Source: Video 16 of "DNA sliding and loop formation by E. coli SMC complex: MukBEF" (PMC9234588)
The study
The author uses single-molecule TIRF microscopy on purified E. coli MukB, MukE and MukF, with either DNA or MukB fixed to a PEG-coated coverslip, to test how the complex interacts with DNA. No cells are filmed.

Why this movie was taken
By its number, it belongs to the assay in which His6-tagged MukB is mixed with linear 48.5 kb lambda DNA in low-salt buffer, then captured on a coverslip carrying biotinylated anti-His antibody; the DNA itself has no engineered attachment. The text places it at low MukB concentration, before MukE, MukF and ATP are tested. It does not describe the colours of this file: green is probably DNA stained with Sytox orange and red probably the Cy5 (MukB) channel. That this two-colour wide field is the example described in the text is not certain. Single panel; printed clock 0.0 to 19.9 s, 31 frames, about 0.7 s apart. Scale bar 5 µm.

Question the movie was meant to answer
How does linear DNA behave over time, under laser illumination, on a surface carrying MukB?

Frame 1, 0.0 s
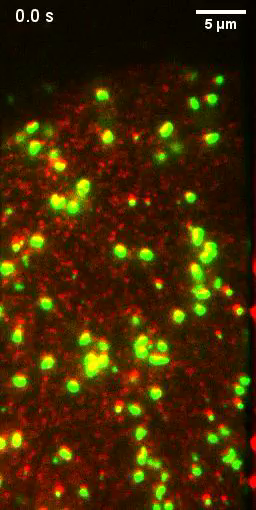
The system is a purified chromosome-organising machine meeting DNA on glass, with no cell around it. MukB is the SMC subunit of E. coli MukBEF: a dimer with long coiled-coil arms, a hinge and ATPase heads. In cells it works with the kleisin MukF and with MukE, using ATP to organise the chromosome into loops. Here, by the background, MukB is probably alone, held by its His tag to surface antibody, so any DNA retained should be held through MukB or by nonspecific sticking.

At the start, the lambda molecules sit as separate compact bodies, mostly about 1–1.5 µm across, with a few clusters that may be several molecules together. Fully extended, each would span about 16 µm, and none is drawn out into a line. That size is near what a relaxed lambda coil would give, so it does not by itself show that MukB has condensed the DNA. Most bodies carry probable MukB signal, shifted the same way in each, which suggests channel misalignment; dye bleed-through could also contribute. Fainter MukB specks lie between them, probably protein without DNA.

The movie now asks whether illuminated, dye-loaded DNA stays compact, unfolds, breaks or detaches, which would show how MukB holds it.

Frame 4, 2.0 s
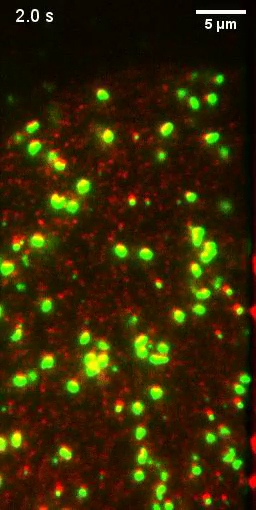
Most lambda molecules stay anchored and compact, while others exchange between the solution and the surface. The anchored bodies keep their places, with only slight shifts and shape changes, as expected of a flexible coil held at one or a few points. None draws out into a line or visibly breaks, so two seconds of illumination has not opened them.

Other DNA bodies visit only briefly. One appears beside the mid-field cluster at 0.6 s and is gone by 1.3 s; new ones, some blurred, are present at 2.0 s. These are probably free coils diffusing through the thin illuminated layer, where a coil this size can leave within one frame. Several carry little MukB signal, which makes simple dye bleed-through a weaker explanation for the signal on anchored DNA, unless the channels were recorded at different moments.

The faint MukB specks between the DNA are dimming, probably from Cy5 bleaching, though some protein could be leaving.

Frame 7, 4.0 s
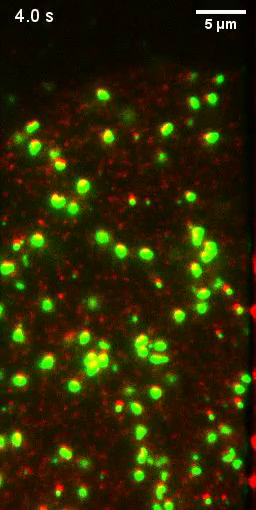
The anchored lambda molecules still hold as compact coils, while free DNA keeps sampling the surface. Nearly all the bright bodies keep their places with only slight wobble, and none stretches or visibly breaks, so four seconds of illumination has not opened them.

Next to the mid-field pair, a DNA body arrives at 2.6 s, is faint at 3.3 s and is bright at 4.0 s. It may be one coil moving toward the surface, or successive visitors; only its persistence would show capture. Two dimmer bodies near the upper right edge are gone by 2.6 s. Each was seen in that place only at 2.0 s, so they were probably passing coils rather than anchored ones letting go.

A blurred, coil-sized patch of probable MukB signal drifts past the central cluster: beside it at 2.6 s, over its upper coil at 3.3 s and clear of it at 4.0 s, in steps of about 2 µm. Its MukB signal exceeds its DNA signal severalfold, so it is probably a diffusing protein aggregate, perhaps with a little DNA. Passing coils instead show a Cy5-channel signal only about a fifth to a quarter of their DNA signal, much as dye bleed-through would give. Most anchored coils show nearly twice that, which supports real MukB on them.

The fainter MukB specks dim further, consistent with bleaching.

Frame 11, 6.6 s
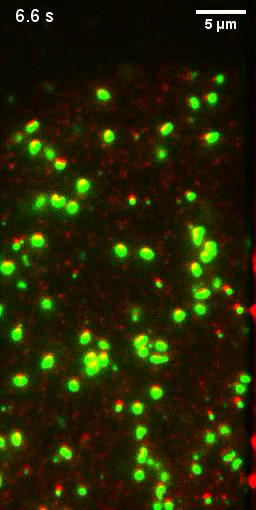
The surface still sorts lambda DNA into two populations: coils that are held and coils that only pass by. The DNA body beside the mid-field pair, bright at 4.0 s, is gone by 4.7 s, so it was not stably captured. Another presses against an anchored coil at the left at 5.3 s and has gone by 6.0 s; a new one lies beside the left-hand pair at 6.6 s. Being near the surface is therefore not enough for retention. Probably these coils never touch an available MukB, or touch too briefly to form enough contacts.

Anchored coils hold their places. A few elongate slightly for one frame and round up again, which fits thermal fluctuation of tethered DNA rather than progressive unfolding, and none visibly breaks.

The patch of probable MukB signal beside the central cluster also vanishes by 4.7 s, so it was mobile, though whether it carried DNA remains open. The fainter MukB specks keep dimming gradually, still consistent with bleaching.

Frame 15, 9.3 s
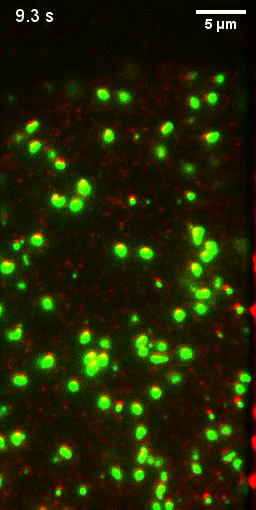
The surface now appears to capture a lambda molecule from solution. A DNA body absent at 6.6 s lands at 7.3 s beside the small MukB-rich body below the central cluster, and stays there through 9.3 s. Four consecutive frames in place set it apart from the passing coils. It remains a compact, slightly changing blob. Its rim of probable MukB signal, present from arrival, is somewhat stronger than passing coils show but weaker than on most established coils. It may have brought a little MukB from solution or met surface MukB, though nonspecific sticking remains possible and bleed-through contributes.

Most other encounters still fail: the coil beside the left-hand pair leaves by 7.3 s, and one near the new arrival is seen clearly only at 8.0 s. Another coil, blurred near the top at 8.6 s, comes into sharp view at 9.3 s beside the uppermost anchored molecule, probably settling toward the surface. Several more are present at 9.3 s, their fate unknown.

Established coils remain anchored. Two at the left stretch briefly at 8.6 s without opening into lines, while a short rod right of the central cluster keeps its elongated shape, perhaps because it is held at two or more points. No breakage is visible.

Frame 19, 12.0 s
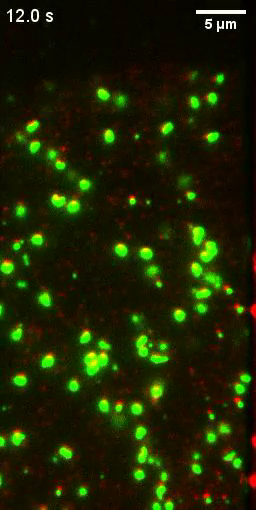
Lambda capture now looks stable for one molecule, while a second, briefer hold gives way. The coil that landed at 7.3 s is still beside the small MukB-rich body at 12.0 s, which strengthens the case for real retention, though not yet for MukB as the cause. The coil that arrived beside the uppermost molecule at 9.3 s keeps its place through 11.3 s, then turns dim and diffuse at 12.0 s, probably lifting from the surface on weak contacts. Its MukB-channel signal never rose above that of passing coils. The bright coil right of the rod at 9.3 s is gone by 10.0 s, so brightness alone does not mark an anchored molecule.

The large coil at upper left starts to shrink at 11.3 s, and by 12.0 s it is rounder and covers about a third less area. A faint, diffuse DNA patch lies about 1.5 µm from it at 12.0 s. An overlapping molecule may have left, or light may have cut part of the coil free; contraction, with the patch a chance visitor, is also possible.

At 12.0 s an anchored coil below the rod enlarges and gains probable MukB signal on its far side, perhaps from an arriving MukB–DNA body. Most other coils stay compact.

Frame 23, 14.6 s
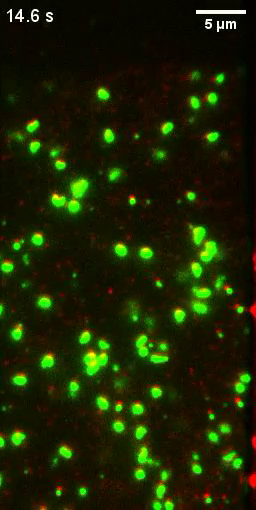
The surface is now gaining lambda molecules rather than losing them. The coil that came to rest beside the uppermost molecule at 9.3 s is gone by 12.6 s, so its dimming at 12.0 s was probably the start of release after a stay of about 3 s. This is a capture that failed, not the loss of an established anchor: none of the roughly 80 DNA bodies present at the start has clearly left. Weak contacts giving way would explain it, and no fragments are seen. A coil seen at the left at 12.0 s, gone by 12.6 s, was a single-frame visitor.

In the other direction, a diffuse DNA body just below the small MukB-rich body becomes compact at 12.6 s and stays through 14.6 s, probably a second landing near the earlier captured coil. Its MukB-channel signal is only a little above that of passing coils, so bleached surface MukB or nonspecific sticking could be holding it. A visitor below the mid-field pair touches the right-hand coil, backs off and is gone by 14.0 s.

The coil below the rod is compact and alone by 13.3 s, so its growth at 12.0 s was a passing neighbour. The enlarged body above the left-hand pair at 14.6 s is probably a similar overlap, and a dim coil appears to its right in the same frame. The remaining coils wobble, but none opens into a line.

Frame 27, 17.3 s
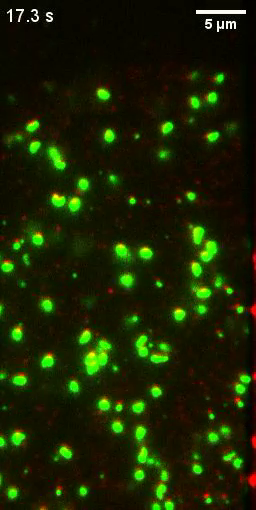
The surface keeps exchanging DNA while its established coils hold. Both lambda molecules captured beside the small MukB-rich body remain in place, so these attachments have lasted about 10 s and nearly 5 s. Three more bodies are in place at 17.3 s: one at the left edge since 16.0 s, and two since 16.6 s, below the mid-field pair and in the lower left corner. Two or three frames cannot establish capture. The one below the mid-field pair is bright and fairly still, yet its MukB-channel signal is only about a fifth of its DNA signal, as in coils that merely pass, so bleed-through could account for it. Most established coils still exceed that level, so their rims probably do report MukB. The new body may be nonspecifically stuck, held by unlabelled or bleached MukB, or just slow to leave.

The enlarged body above the left-hand pair becomes a single compact coil by 15.3 s, supporting overlap. A coil in the right-hand group likewise doubled in apparent size at 14.6 s and is back near its earlier size at 15.3 s, so it too was overlapped rather than cut. The dim coil that appeared above the left-hand pair at 14.6 s keeps within about 1 µm while it shifts, elongates and shrinks, probably weakly held. No coil draws out into a lasting line.

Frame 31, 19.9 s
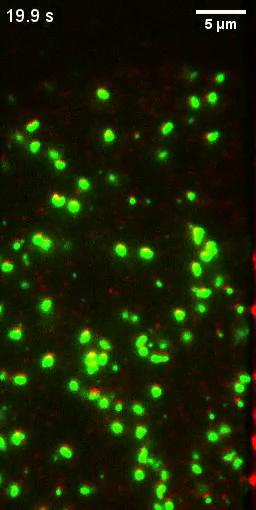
The system ends as it began, with compact lambda coils held on the surface and free ones testing it. The body below the mid-field pair is gone by 18.0 s, so it was a slow visitor. The bodies in the lower left corner and at the left edge are still there, as are both coils captured beside the small MukB-rich body and the weakly held dim coil at upper left. Another coil nudges the established coil on the other side of the MukB-rich body at 18.6–19.3 s and leaves by 19.9 s.

At 19.9 s a DNA body arrives beside the left captured coil with about three times the MukB signal, relative to its DNA, of ordinary passing coils. It is this bright although surface Cy5 has faded, suggesting that some MukB–DNA complexes form in solution; its fate is unseen.

Above the central cluster, a weakly held molecule trails a diffuse, moving tail from a fixed spot. The spot dims by about a third as the tail extends at 18.0–18.6 s, so the tail is probably its own loose DNA. At 19.9 s two compact spots lie there: the loose part may have gained a second contact or been cut, or a visitor may have joined.

Over 20 s, none of the roughly 80 starting bodies clearly lets go or unfolds into a line. MukB is the likely holder, but only a MukB-free surface could show that.

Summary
MukB is the DNA-binding SMC subunit of MukBEF. Here it is probably held alone by surface antibodies, where it can catch lambda DNA without ATP-driven help from MukE and MukF. From 0.0 s most DNA molecules sit as separate compact coils, and none of the roughly 80 starting bodies is clearly lost by 19.9 s. Most carry probable MukB signal, at first about twice what bleed-through would explain. Free coils visit, and many leave within one or two frames. One lands beside a small MukB-rich body at 7.3 s and stays to the end; a second settles nearby by 12.6 s and also stays. Later arrivals remain at upper left (14.6 s, loosely), at the left edge (16.0 s) and in the lower left corner (16.6 s). Another is held only from 9.3 to 12.0 s, so some contacts fail. A large coil at upper left loses about a third of its area at 11.3–12.0 s, perhaps by losing an overlapping neighbour or a fragment. Faint MukB specks fade throughout, probably by Cy5 bleaching.

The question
The movie answers partly. Under 20 s of illumination, surface-held linear DNA stays compact and anchored; none opens into a lasting line, and the surface slowly gains molecules. The 0.0, 9.3 and 19.9 s frames show the stable coils, 7.3–19.9 s the clearest capture, and 9.3–12.6 s a failed one. In another movie of the study (video 15, conditions not known here), DNA bodies drift over dense MukB specks: about a quarter of positions are still occupied 4 s later, against 94% here. So lying near such a surface does not by itself hold DNA. Light-induced cutting is not clearly seen, but a compact coil could hide it; in video 18 a DNA thread held at both ends visibly parts, cause unreported. The movie cannot show that MukB holds or condenses the DNA: relaxed lambda coils are about this size, nonspecific sticking is uncontrolled, and channel identities are inferred. In gel assays, MukB alone condensed nicked plasmid but not linear DNA (PMC8934648).

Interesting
1. Two lasting captures occur beside the same small MukB-rich body. This could mark a patch rich in available MukB, or simply a sticky spot. Confidence is low with two events. Mapping many landings against MukB density, with MukB-free and antibody-only surfaces, would test it.

2. Coils captured late show little more MukB-channel signal than passing coils, whose signal is a steady fifth or so of their DNA signal, as bleed-through would give. They probably arrived nearly free of labelled MukB and were held by bleached surface MukB or by sticking. I am fairly sure of the comparison, less of the cause. Intermittent Cy5 excitation with a DNA-only bleed-through control would separate these.

3. Above the central cluster, one molecule trails a diffuse tail from a fixed spot that dims as the tail extends, then appears as two compact spots at 19.9 s. The loose segment may have gained a second contact, been cut, or been joined by a visitor. Confidence is low because the movie ends there. Longer recording under flow would show whether the spots are connected. Cutting could be tested by varying laser dose or adding an oxygen scavenger; light is known to break single dye-stained DNA molecules (with YOYO-1, PMC5561226).

